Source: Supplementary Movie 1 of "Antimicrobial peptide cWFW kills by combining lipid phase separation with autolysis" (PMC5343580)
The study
CWFW is a small synthetic cyclic peptide (cyclo-RRRWFW) already known to be active against bacteria. The authors use the rod-shaped Gram-positive bacterium Bacillus subtilis, together with model membranes, to investigate how the peptide acts on cells.

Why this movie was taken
It follows individual living bacteria over time in the absence and presence of the peptide. Wild-type B. subtilis 168 is filmed at 37 °C in solid LB medium. Left panel, labelled "untreated": no peptide. Right panel, labelled "+cWFW": 25 µM cWFW. The images appear to be phase contrast, with cells dark on a grey background; there is no fluorescent marker. The two panels show different fields with different numbers of cells at the start. The printed clock runs from 00:00 to 08:00 over 97 frames; its unit is not stated, but it is most likely hours:minutes, which gives about 5 min per frame. No scale bar is visible in the frames seen.

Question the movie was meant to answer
How do the number, size, shape and phase-contrast appearance of the cells develop over time with and without cWFW, and do all cells in a field behave alike?

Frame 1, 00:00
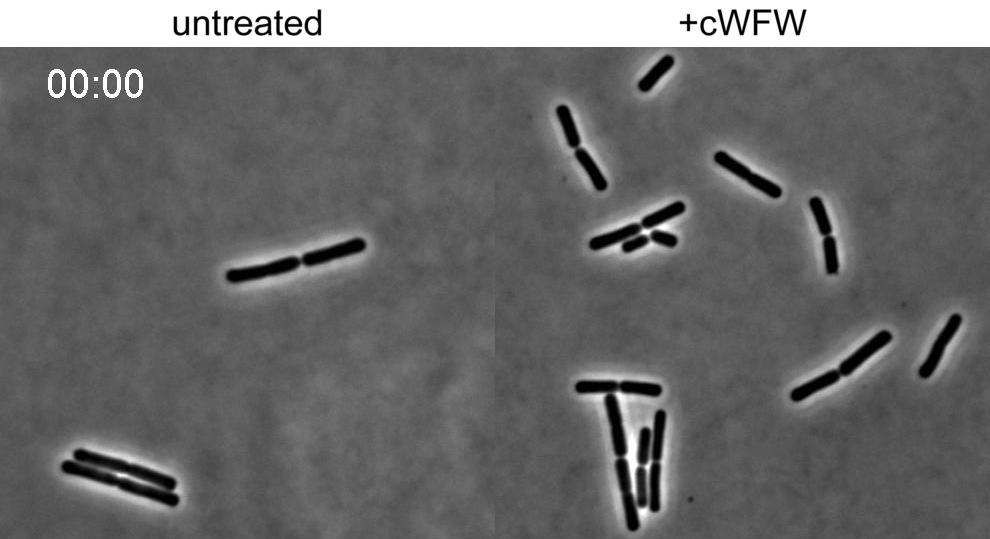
Each rod is a single *Bacillus subtilis* cell, a turgor-pressurised cytoplasm bounded by a membrane and a thick peptidoglycan wall. In growing cells of this species, MreB-guided synthesis inserts new wall along the sides, so the rod lengthens at nearly constant width. An FtsZ ring then directs a septum across the middle, and autolysins later split the daughters, which often stay linked end to end for a while. The membrane carries the ion gradients and anchors the wall-building and division machinery. It is rich in anionic lipids, so it is a likely first target for cWFW, whose three arginines are cationic and whose Trp-Phe-Trp cluster favours the lipid interface. In earlier work cWFW accumulated in the membrane at distinct sites and killed without permeabilising it (PMC4398456). The experiment asks whether peptide-exposed cells stop growing, lose shape or lyse, and whether they all respond together.

At the start, nearly all cells in both fields look intact and had recently been growing. They are smooth and phase-dark, as expected for dense, retained cytoplasm, and many are joined in pairs or short chains or notched at mid-cell, indicating recent or ongoing division. The treated field has more cells, several of them shorter. None is swollen, but one inner cell of the large cluster is already slimmer and somewhat greyer than the rest, so it may have begun to lose density, although its neighbours' halos could exaggerate this. Most cells are rendered fully black, so a small early loss would not show, and the time since peptide addition is not given.

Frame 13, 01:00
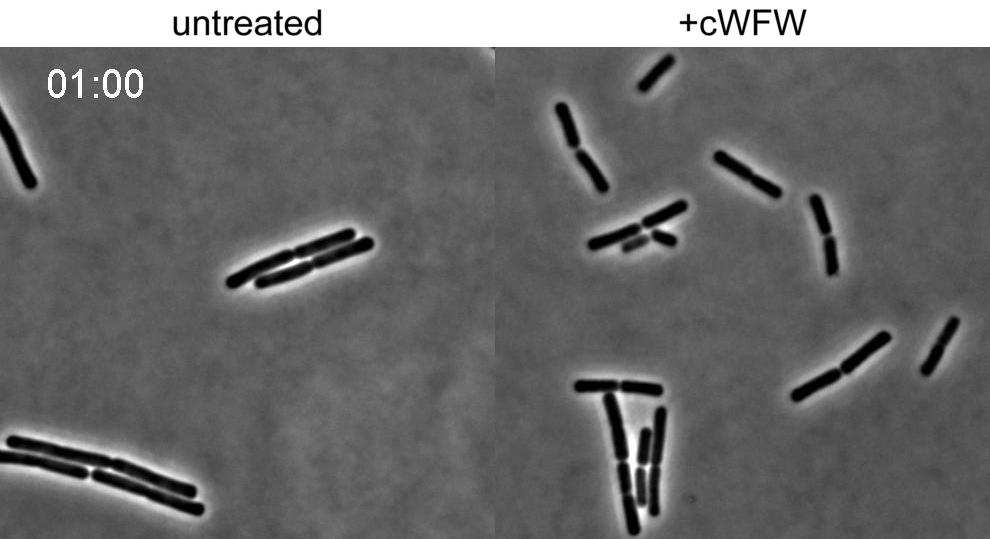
The untreated bacteria keep building wall and dividing, while cWFW nearly stops elongation without bursting the cells. In one hour untreated rods and chains lengthen about 1.8-fold at constant width, implying a doubling time of roughly 70 min. The two end-to-end cells lose alignment as their growing inner poles slide past each other, and each then develops a clear mid-cell division site.

The treated cells lengthen by only a few percent, yet most stay phase-dark and rod-shaped, so they retain dense cytoplasm. The notch in the isolated rod at the far side becomes distinct, suggesting that division already under way can still advance. Arrest without general lysis could reflect disturbed membrane-bound wall synthesis or a loss of membrane energy; phase contrast cannot separate these.

One short cell in the small cluster has turned pale while keeping its outline. It has probably leaked cytoplasm through a damaged membrane, leaving the wall largely intact. Its dark neighbours show that cells do not fail together.

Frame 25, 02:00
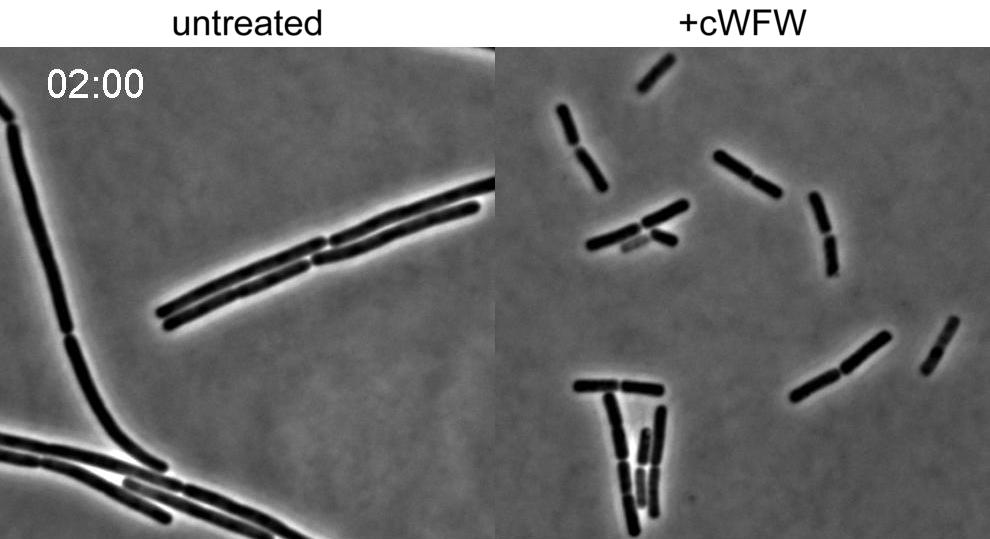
Untreated growth speeds up, while cWFW-treated cells remain arrested and a few more lose cytoplasmic density. The untreated central pair of chains lengthens about 2.5- to 3-fold this hour, a doubling time near 40 min against roughly 70 before, probably as cells adapt to the warm, rich medium. Width holds, so new wall still goes into the sides. The chain entering from the edge shows a clear division site by 01:40, yet its daughters stay linked. Between 01:50 and 02:00 its tip meets the neighbouring chains and it bows, as those chains splay apart. Growth has become pushing force, which the rods accommodate by bending.

Treated rods barely lengthen. The earlier pale cell fades further, and the isolated rod and the inner cells of the large cluster gradually grey without bursting, consistent with slow leakage through damaged membranes inside persisting walls. Because that isolated rod is now fading, its sharper notch is weaker evidence that division advanced under peptide. Most neighbours remain dark, so susceptibility or timing differs between cells.

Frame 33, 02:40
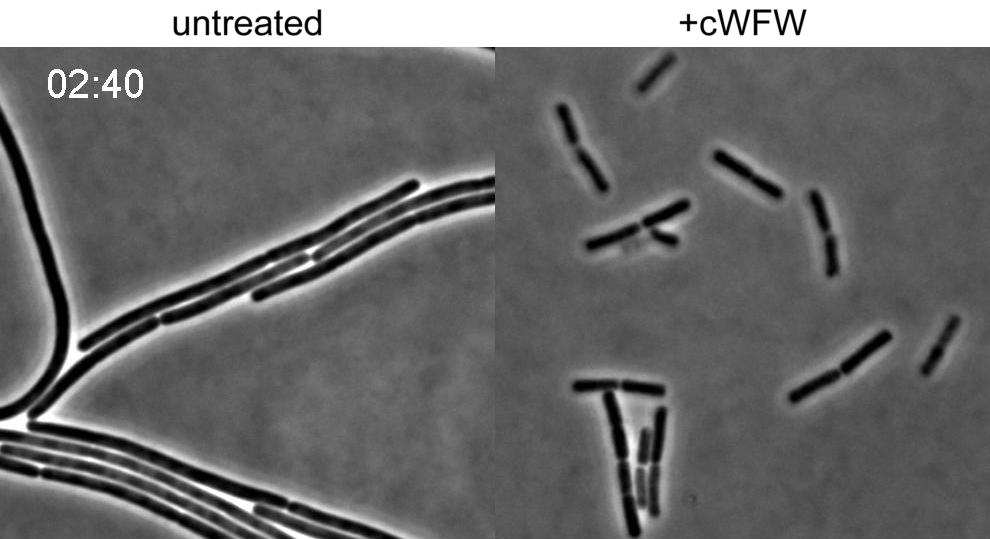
Untreated cells hold their fast pace, and linked daughters now come apart. The central cells double in length in 40 minutes at constant width, matching the earlier estimate, and one shows a clear new division site at its middle. Their inner ends, no longer held end to end, slide past each other, turning lengthwise growth into side-by-side packing.

The long bowed chain is first driven along the neighbouring bundle. A pole of the central group reaches it by 02:30, pressing at a cell junction that hinges, and by 02:35 the chain has parted there. The upstream part then curves the opposite way, while the other stays in the bundle. Autolysins had probably weakened the shared septal wall, with bending and pushing finishing the separation.

cWFW-treated cells neither multiply nor rearrange and lengthen by only about 1–2%, but greying is no longer confined to a few. The first pale cell is barely visible, consistent with further loss of contents and possibly wall breakdown, and the isolated rod and inner cluster cells fade further. The rod at the field's edge and both linked pairs beside the small cluster and near the isolated rod also begin to lose contrast, while several cells in the same field stay black. Focus alone therefore cannot explain it; the peptide is probably draining density slowly from many cells, each at its own pace.

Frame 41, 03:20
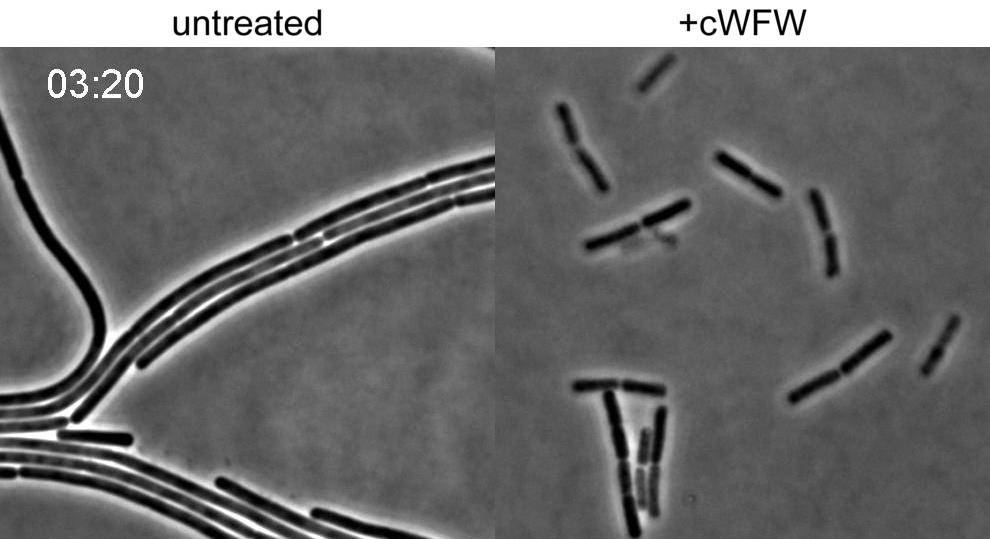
Untreated cells keep elongating at constant width, but one appears to lyse abruptly. The central chains slide along each other and drive their inner ends in beside the bowed chain, folding it into a tighter curve. A cell junction carried inward with them stays aligned until about 03:05, then hinges under load by 03:20, so septal joints again act as the weak points.

Between 03:15 and 03:20 a long cell in the outermost chain of the neighbouring bundle vanishes, leaving a gap with faint remnants, while the short cell beside it shifts into the space. Sudden lysis is likely, perhaps from autolysin imbalance, prophage induction or mechanical stress; ejection from the focal plane is less likely. Occasional lysis is therefore not unique to peptide treatment.

Under cWFW, the short cell beside the first faded one fails abruptly: it is still dark at 03:10 and has lost most of its density by 03:15, so its membrane or wall probably gave way, unlike the hour-long fading of its neighbour. Elsewhere the slow greying deepens in most rods, including the linked pairs and the crosswise pair of the large cluster, while a few cells stay black. The same peptide dose thus produces both gradual loss and sudden collapse.

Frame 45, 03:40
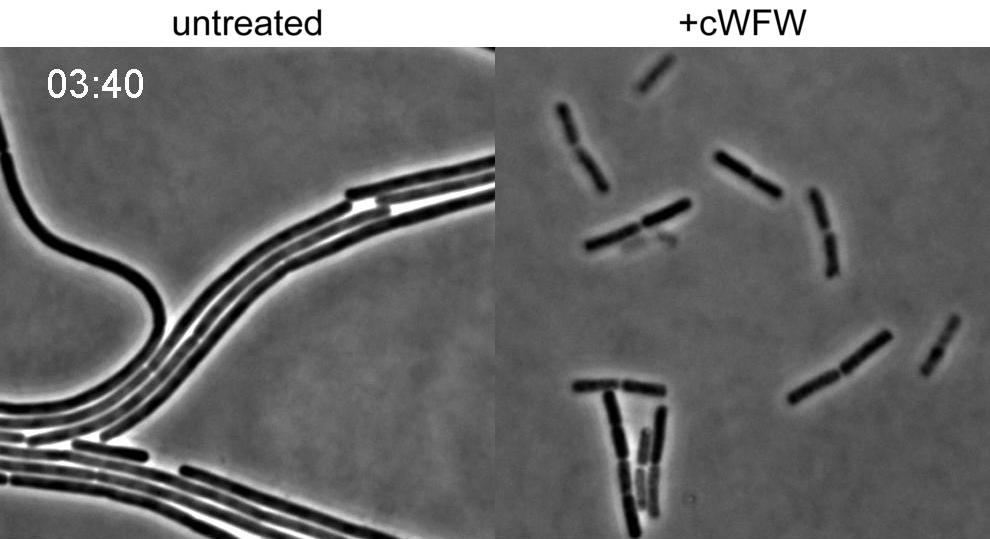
Untreated cells keep adding sidewall, and with chain ends hemmed in, that growth becomes bending and sliding until cell junctions give way. The visible stretch of the bowed chain lengthens about 1.4-fold in 20 minutes, though part of this may be chain pushed in from outside the field, and it deepens into a tight S without lysing. Inner poles of the central chains wedge between it and the neighbouring bundle. Between 03:35 and 03:40, two adjacent junctions farther along shift sideways abruptly, leaving their cell ends offset, probably because autolysin-thinned septal walls buckled under compression.

The short cell beside the earlier lysis site pivots and is pressed back against the bundle, but hardly lengthens. It stays phase-dark, so it is probably stalled rather than leaking. The next outermost cell of the same chain disappears between 03:30 and 03:35 and leaves grainy remnants where it lay, so it probably lysed too.

Under cWFW, no cell visibly multiplies or moves, and most of the already greying rods pale slightly further. The loss is slow and widespread, while a few cells remain black, so cells share the arrest but not the pace of density loss.

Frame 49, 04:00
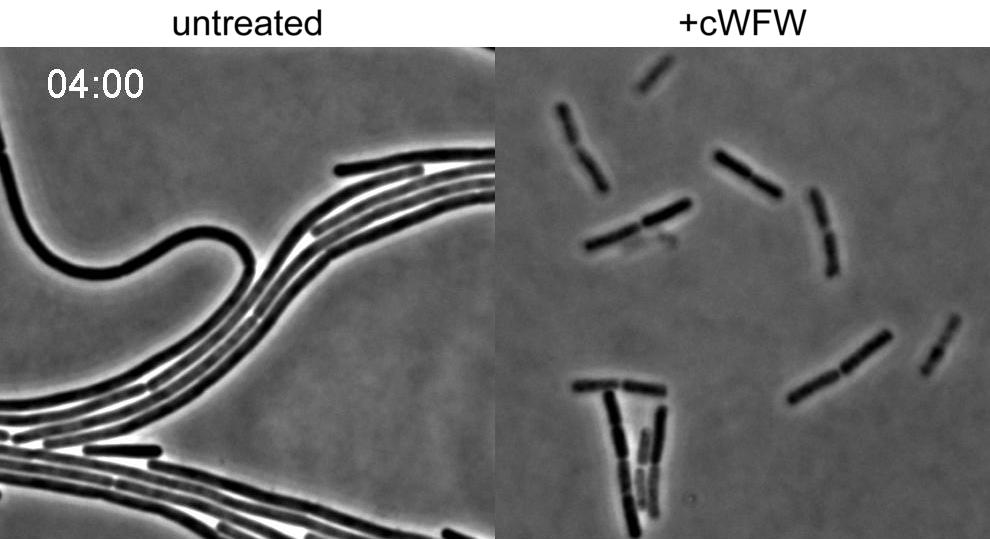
Untreated cells turn continued elongation into large-scale folding and sliding. The visible part of the bowed chain lengthens about 1.5-fold, but some of that may be chain fed in from outside the field, so it gives no clean growth rate. Its bend travels along the bundle and tightens into a deep loop, yet its cells keep constant width and dense cytoplasm, so their walls tolerate strong curvature.

The two junctions that buckled earlier have now clearly separated. Their freed poles slide past each other and overlap increasingly, so breaking the septal link relieves compression by adding a parallel row. A growing chain in the neighbouring bundle advances into the gap left by the lysed cell, touches the short cell around 03:55 and pushes in beneath it by 04:00. That short cell is only shifted and turned; still dark and no longer than before, it looks stalled but not leaky.

cWFW-treated cells do not multiply or move, and their slow density loss continues: the linked pairs, the crosswise pair and the inner cells of the large cluster are all greyer than at 03:40, while a few cells in the same field stay black. Loss at such different rates within one field points to differences between cells rather than a change of focus.

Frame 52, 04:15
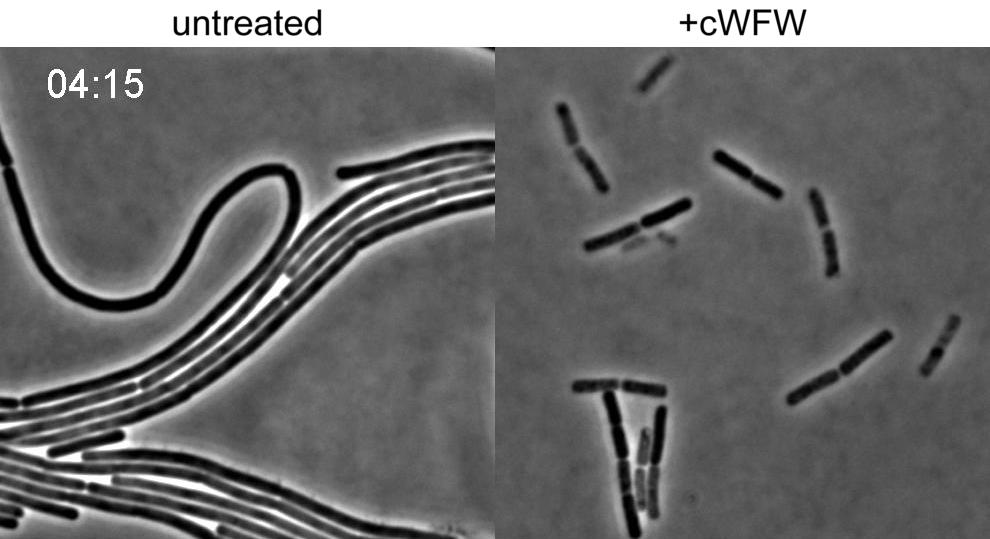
Untreated cells keep elongating, and compressed growth is released by folding and by sliding at freed poles. The visible bowed chain gains roughly 1.3-fold in 15 minutes, part of it perhaps fed in from outside the field, pushing its loop outward into a narrow hairpin while keeping uniform width and dense contents. A slight corner appears on its other bend by 04:15, probably a septal junction beginning to hinge. Inside the bundle, the separated poles keep passing each other in opposite directions, extending the side-by-side overlap.

The stalled short cell is carried backward and tilted between the bundles as a neighbouring chain's pole advances beneath it; it stays dark and essentially unchanged in length. Near the edge of the field, a dark cell beside the lower bundle disappears between 04:10 and 04:15, leaving grainy material where it lay, so another lysis is likely, though the edge limits certainty.

Under cWFW, growth remains arrested and many rods are grey and uneven. The isolated rod is slightly paler, with a dense patch near mid-cell, and the inner cells of the large cluster keep fading, consistent with continued slow loss of contents.

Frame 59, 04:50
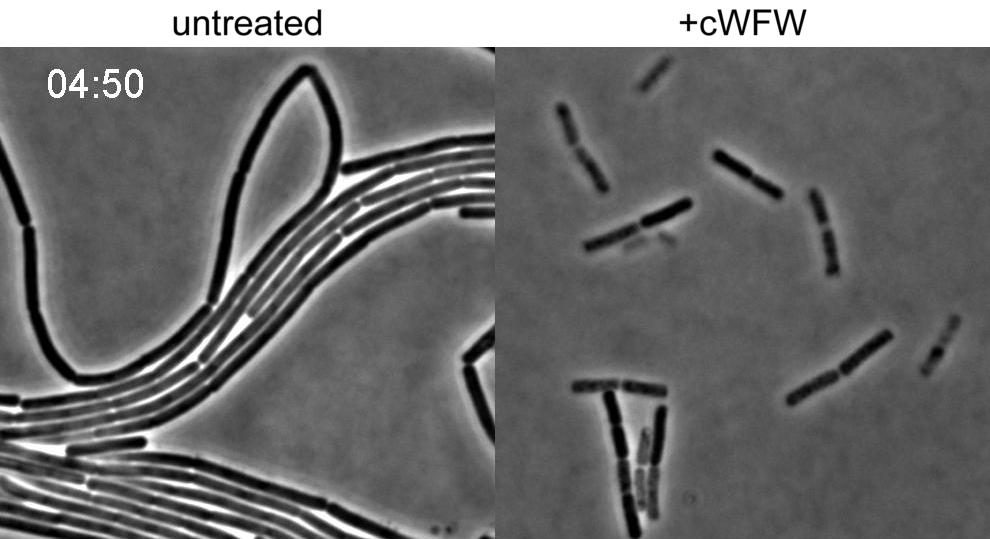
Untreated cells keep elongating, and the bowed chain changes from a smooth curve into straighter cells joined at hinges. The corner suspected at 04:15 reaches the bundle by about 04:30 and sharpens into a visible cell junction. Further hinges appear at the loop's apex, along its limb and, by 04:50, at its lower bend. Septation has probably divided long cells into stiffer units whose septal joints yield before the sidewalls; none visibly lyses in bending.

Between two traceable joints, length rises only about 1.2-fold in the 20 minutes from 04:20, suggesting a doubling time of 70 to 85 minutes. Growth is thus slower than the 40 minutes seen around 02:00 to 02:40. Freed poles inside the bundle continue sliding past one another. Another chain enters the open space after about 04:35 and folds sharply at a junction.

Under cWFW, the isolated rod pales further into uneven patches, and both linked pairs, the crosswise pair and one cell of the long pair in the small cluster also lose contrast. The other cell of that pair stays black. Slow loss of contents is therefore spreading through the arrested population, but sister-like neighbours still differ.

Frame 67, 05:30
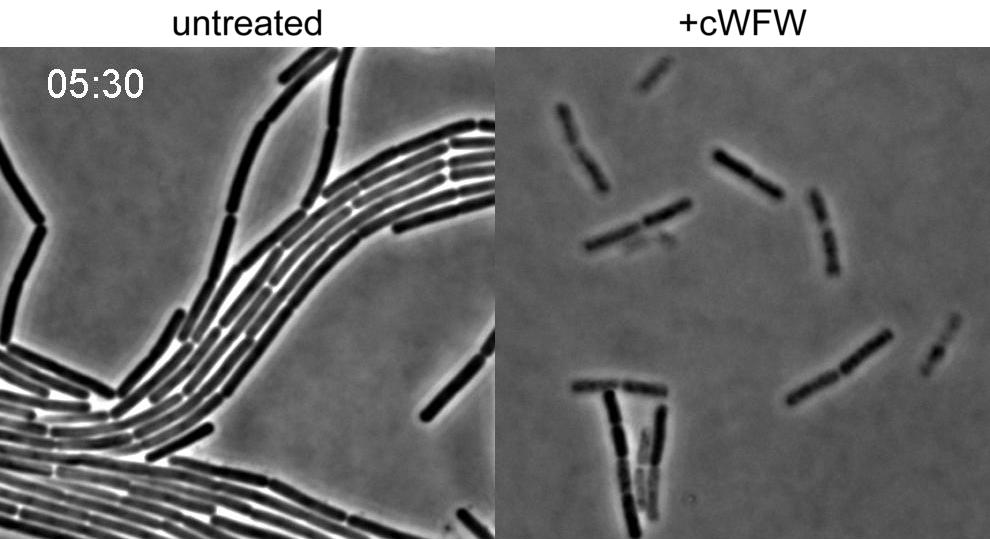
Untreated cells divide into shorter units and, as growth keeps compressing them, new septal joints yield. In the bowed chain, a long cell beside the bundle gains a division site by 05:05; its two daughters together reach about 1.4 times the original length by 05:30. Lengths between other joints give a doubling time of 65 to 80 minutes, still well below the early pace, perhaps from nutrient depletion or crowding.

The next cell also becomes visibly divided. Its new junction gives way between 05:25 and 05:30, and the daughters' poles slip past each other, suggesting rapid release of stored compression. Many junctions within the bundle become clearer, consistent with continued septation and splitting of shared wall. The sharply folded chain opposite parts at its hinge between 04:50 and 04:55; one freed rod then slides far past the other, which has left the field by 05:20. The stalled short cell is swung around without lengthening, yet stays dark.

Under cWFW, the very dark cell in the pair beside the faded remnants holds until about 05:10 and then greys visibly by 05:30, losing contents hours after its growth stopped. Its outline persists. The other grey rods keep paling slowly, and only a few cells stay black.

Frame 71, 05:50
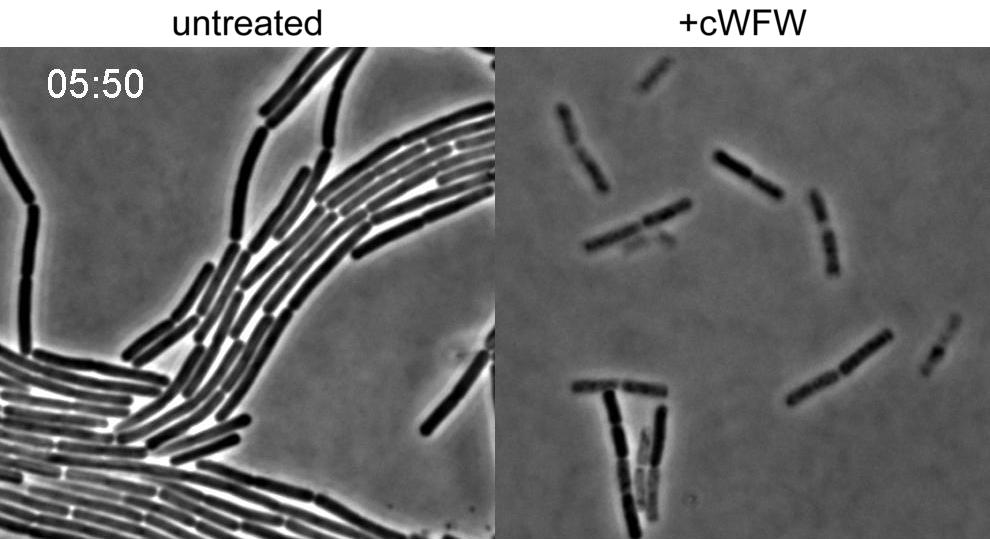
The untreated bundle loses its continuous curve because septal links give way across the elbow, so growth is now taken up mostly by sliding. The hinge at its inner corner parts between 05:35 and 05:40. Deeper junctions offset too, with poles overlapping around 05:35–05:40. By 05:50 two staggered arrays slide past each other, and a pair of cells is pushed out to leave a gap. Breaking links probably relieves stored compression while each rod's wall stays intact. In the kinked chain opposite, the lower cell lengthens about 1.2-fold and shows a clear division site by 05:40, a doubling time near 75 minutes, so growth is still below the earlier fast phase. The stalled short cell is carried along beside a rod pushed out of the bundle, still dark and no longer than before.

A pale, blurred body appears beside the chain at the far edge from about 05:40. It could be lysis debris or a cell out of focus; these frames do not decide.

Under cWFW, the pair beside the faded remnants keeps losing contrast, and the cell that greyed last is becoming patchy. Slow, uneven density loss thus continues in arrested cells, while a few stay black.

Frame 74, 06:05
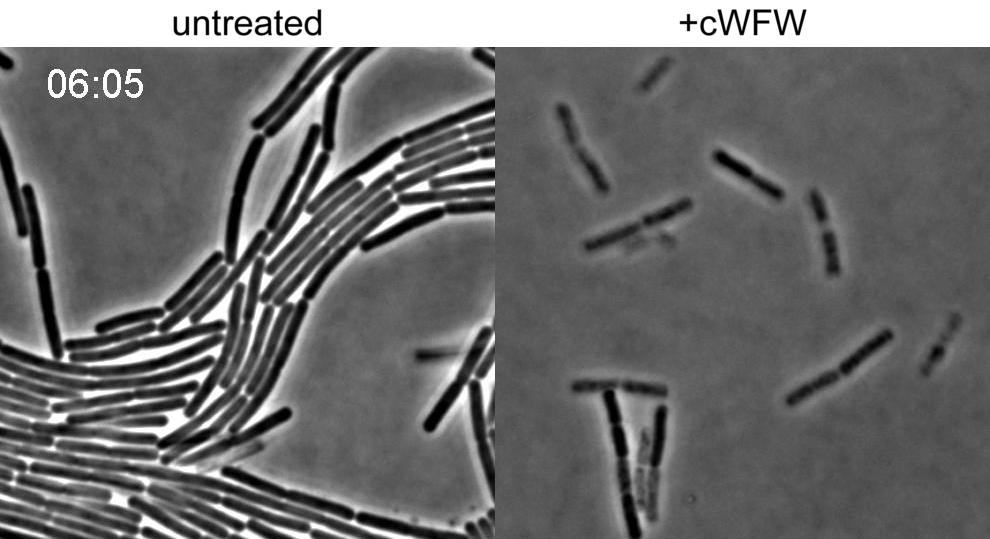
Untreated growth keeps forcing septal links open and pushes cells over one another, while the cell that stalled earlier finally fails. That short cell had lain dark but without lengthening since the lysis beside it. Between 05:50 and 06:05 it loses nearly all its contrast in place, keeping a faint rod outline, while rods around it stay sharp. Its contents have probably leaked or burst out; defocus is less likely, since its outline remains crisp.

The kinked chain on the bundle's outer side parts at its hinge by 05:55, and its freed poles then slide past each other. At the elbow, the gap closes within the same five minutes as the incoming array swings from pointing beneath the outer rows to curving alongside them, a fast slip that probably released a jam. Later movement is slower sliding. The blurred body at the far edge now resolves into a blurred, dark rod, more likely an out-of-focus living cell than debris.

Under cWFW, the cell that began greying after 05:10 and the greyer member of the isolated linked pair pale a little further. No cell multiplies, and a few stay black.

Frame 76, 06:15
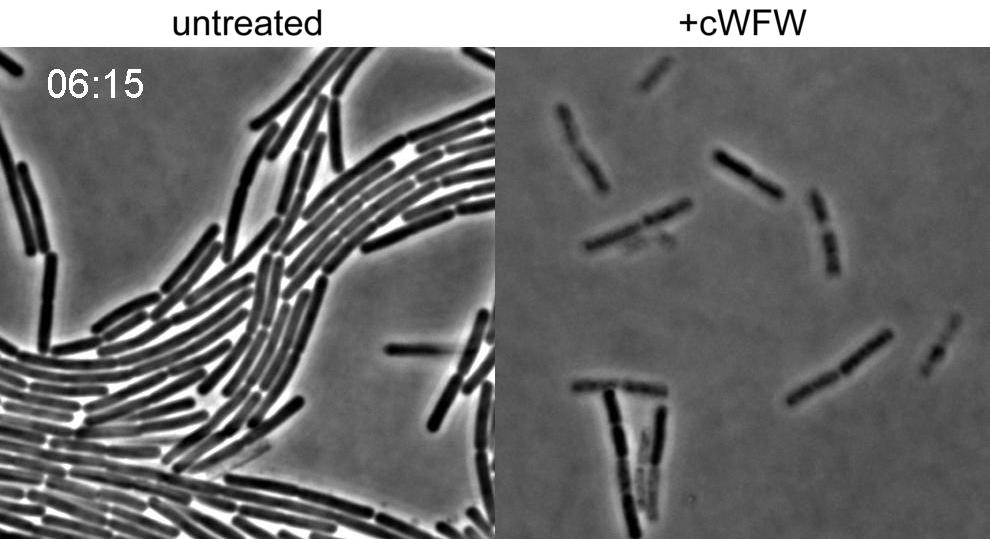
Untreated growth now drives the two staggered arrays past each other by steady sliding, while further links fail in the loose chains. The incoming array's poles advance by similar steps in both five-minute intervals, running alongside the elbow rows, so this is smooth shear without another sudden slip. A chain standing off the bundle breaks line at a junction between 06:10 and 06:15, and its two upper cells overlap more. Its lowest cell lengthens about 1.1-fold at constant width, suggesting a doubling time near 75 minutes.

The blurred rod at the far edge slides farther out and becomes sharper while crossing another cell. This supports it being an intact cell in a different layer, probably pushed from behind since it advances faster than ordinary elongation would explain. The stalled cell that faded remains an empty-looking outline that no longer darkens, as expected of a lysed cell whose wall still holds together.

Under cWFW, growth stays arrested and the late-greying cell near the faded remnants pales slightly more. Other treated cells change little in these ten minutes.

